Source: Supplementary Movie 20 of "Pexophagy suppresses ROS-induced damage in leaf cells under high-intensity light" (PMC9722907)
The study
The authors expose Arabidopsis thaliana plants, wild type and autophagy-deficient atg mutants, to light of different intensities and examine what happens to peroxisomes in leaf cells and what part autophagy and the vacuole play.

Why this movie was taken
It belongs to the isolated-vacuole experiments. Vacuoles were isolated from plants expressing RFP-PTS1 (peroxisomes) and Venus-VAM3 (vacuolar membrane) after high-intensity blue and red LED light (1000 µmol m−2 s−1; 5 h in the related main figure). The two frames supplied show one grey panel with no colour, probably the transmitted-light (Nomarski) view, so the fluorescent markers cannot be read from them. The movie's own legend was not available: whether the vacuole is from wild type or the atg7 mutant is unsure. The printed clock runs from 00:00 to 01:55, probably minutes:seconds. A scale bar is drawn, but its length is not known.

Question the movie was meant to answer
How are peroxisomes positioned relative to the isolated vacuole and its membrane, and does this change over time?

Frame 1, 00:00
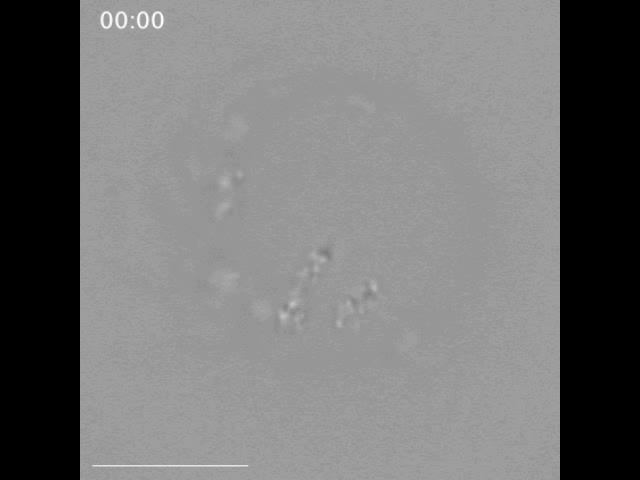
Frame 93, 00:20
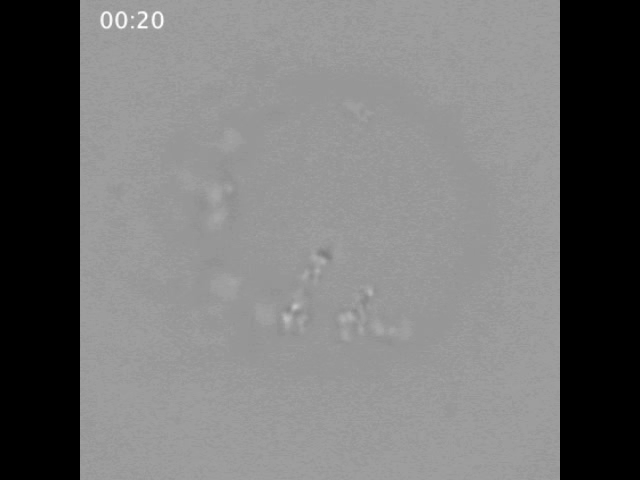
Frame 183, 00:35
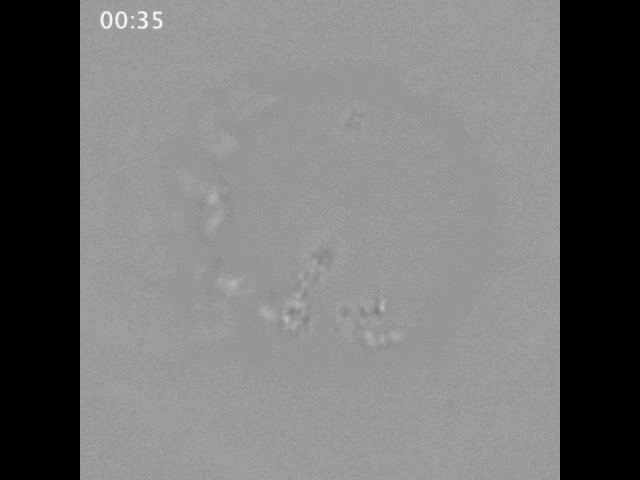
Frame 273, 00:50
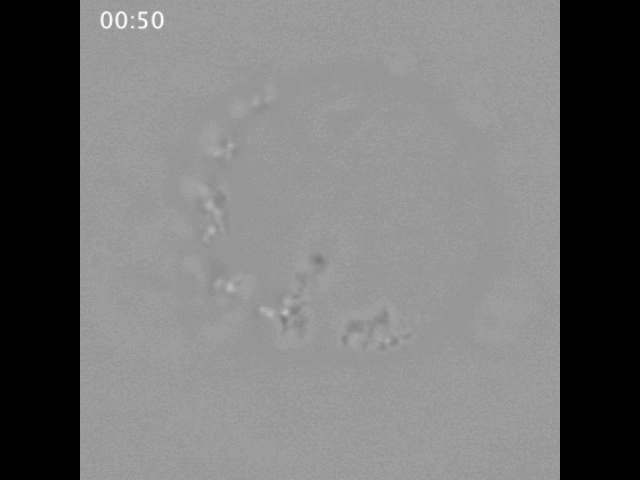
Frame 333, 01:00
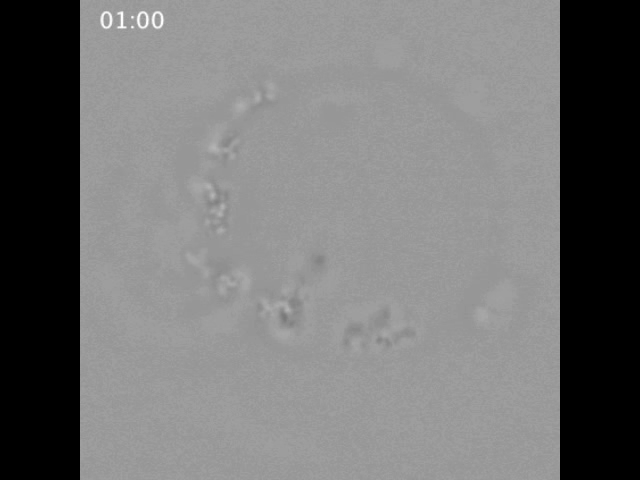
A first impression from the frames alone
The basal peroxisome cluster stays sharp in one place while the tonoplast ring widens past it, like a column through depth. Frames: the cluster's base keeps nearly the same in-plane position from 00:00 to 01:40 and shows resolved granules at almost every step, including 01:25 to 01:40 when the thin boundary is sharp. The notes record that the companion Venus-VAM3 ring widens about one and a half times by 01:10, so the base starts at the ring and ends about a quarter radius inside it. Inference: a single patch on a spherical tonoplast should be sharp at one depth only and then blur, as the long cluster's inner end does. Staying sharp at a fixed place means either that the cluster is tall in depth, such as a pillar, a vertical fold or the remnant of a transvacuolar strand, or that it sank along with the focus. A column or fold would place peroxisomes truly inside the vacuole's spherical outline and is the strongest hint of invagination in this movie.

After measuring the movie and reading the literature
One peroxisome clump reaches inside a vacuole's outline
On one vacuole isolated from an autophagy mutant, one peroxisome clump starts at the surface and continues inside the vacuole's outline as the focus moves deeper, but what surrounds it there was not tested.

What is missing comes first: there is no calibrated z-stack, no dye marking inside or outside, and no crosstalk control. The finding concerns one peroxisome cluster on one vacuole, recorded in two channels sets. No independent repeat was found in the two other isolated-vacuole movies I looked at by eye.

The vacuole comes from the atg7 mutant after strong light. Although called a time-lapse, the recording changes mainly in focal depth. In Movie 19 the tonoplast ring goes from 94 px radius to 71, back to 93, then to about 143, while its wall thins from about 20 to 11 px. A sphere looks like this when focus wavers near a cap and then moves towards the widest plane.

In Nomarski the basal cluster keeps fine contrast well above background to 01:45, while the long cluster's inner end and the right-hand cluster lose theirs. In confocal RFP the basal cluster first lies on the ring (1.05 of its radius) and from 00:55 wholly inside it (0.76-0.81). From 01:05 the left, top and right sectors average within 14 px of the ring; the basal sector is 24-35 px inside. Its granule pattern differs between depth blocks, though I ran no shuffled null. It is not fixed in place: it shifts by 0.3 radius and its summed RFP falls by more than half.

On a spherical model the late cluster is about three to five section thicknesses from the surface over it. That model has a weakness. The inner end also stays bright inside the ring until 00:40, so either it too is inside or the cap is not a sphere. The low-left sector also drifts 8-13 px inward. I therefore put 75% on the basal cluster being inside the outline over part of its depth.

What bounds it is unseen. Venus-VAM3 is raised around it late on, but not at 00:35, and the green band I tested as a tether is also raised elsewhere. A tonoplast pocket, a fold, a trapped strand and free peroxisomes in the lumen all remain open, as does any role of ATG7.

The paper partly has this. Fig. 6c appears to print the cluster inside the ring without comment; Supplementary Fig. 29c shows a deep aggregate in another vacuole; the text says surface, and the Discussion says invagination. Lumenal folds holding organelles are known in intact cells. What is left is one measured case, and a caution that clusters can appear and vanish here because focus moves.

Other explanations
1. One patch that sank with the focus: about 10%. Low between-block pattern correlation and the 00:05 loss speak against it; the missing null and the falling RFP sum leave some room.
2. Depth of field alone: unlikely for the late cluster, since inner end and right-hand cluster blur in the same Nomarski images. But the inner end lasts to 00:40 in RFP, so one cluster is not a sharp control.
3. Swelling at fixed focus: unlikely, because radius falls then rises and the wall thins.
4. Local flattening or a dent in the cap: not excluded; a dent is an inward pocket, a flat cap would shrink the estimated depth.
5. Rolling vacuole: may explain the sideways drift, but a surface patch should still meet the ring.
6. Peroxisomes free in the lumen: not excluded.
7. Crosstalk making the green halo: not excluded; display colours only.

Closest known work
Nearest, opened: PMC9722907 (the source). Same: Fig. 6c appears to show this cluster inside the ring, Supp. Fig. 29c shows a deep aggregate in another atg7 vacuole, and invagination is proposed. Left as new: the measured change from on-ring to inside-ring for one cluster as focus moves, and the warning that appearance and disappearance follow focus.
PMC6901504 (passages opened): tonoplast invaginations capture cytosolic granules in starved cells; intact root/BY-2 cells, different cargo, vesicles reduced in atg2/5/7.
PMC4411111 (passages opened): bulbs and transvacuolar strands in the lumen may hold cytoplasm and organelles; intact cells.
PMC10156165 (abstract only): ATG7-independent microautophagy-type engulfment of photodamaged chloroplasts.
PMC1190192 (abstract only): 3D tonoplast folding in tobacco cells.

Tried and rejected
A first tracking script failed and was replaced. Green band as a tether: rejected, not specific to the basal azimuth. Peak RFP as evidence of focus: rejected, it is at the display ceiling. Absolute depth in micrometres: not claimed, because the legends disagree on the bar. Swelling and a sinking patch: judged unlikely, not excluded. Movie 22 by eye: dark chains blur as the outline widens. Movie 18 by eye: outline size changes little, so no depth test.

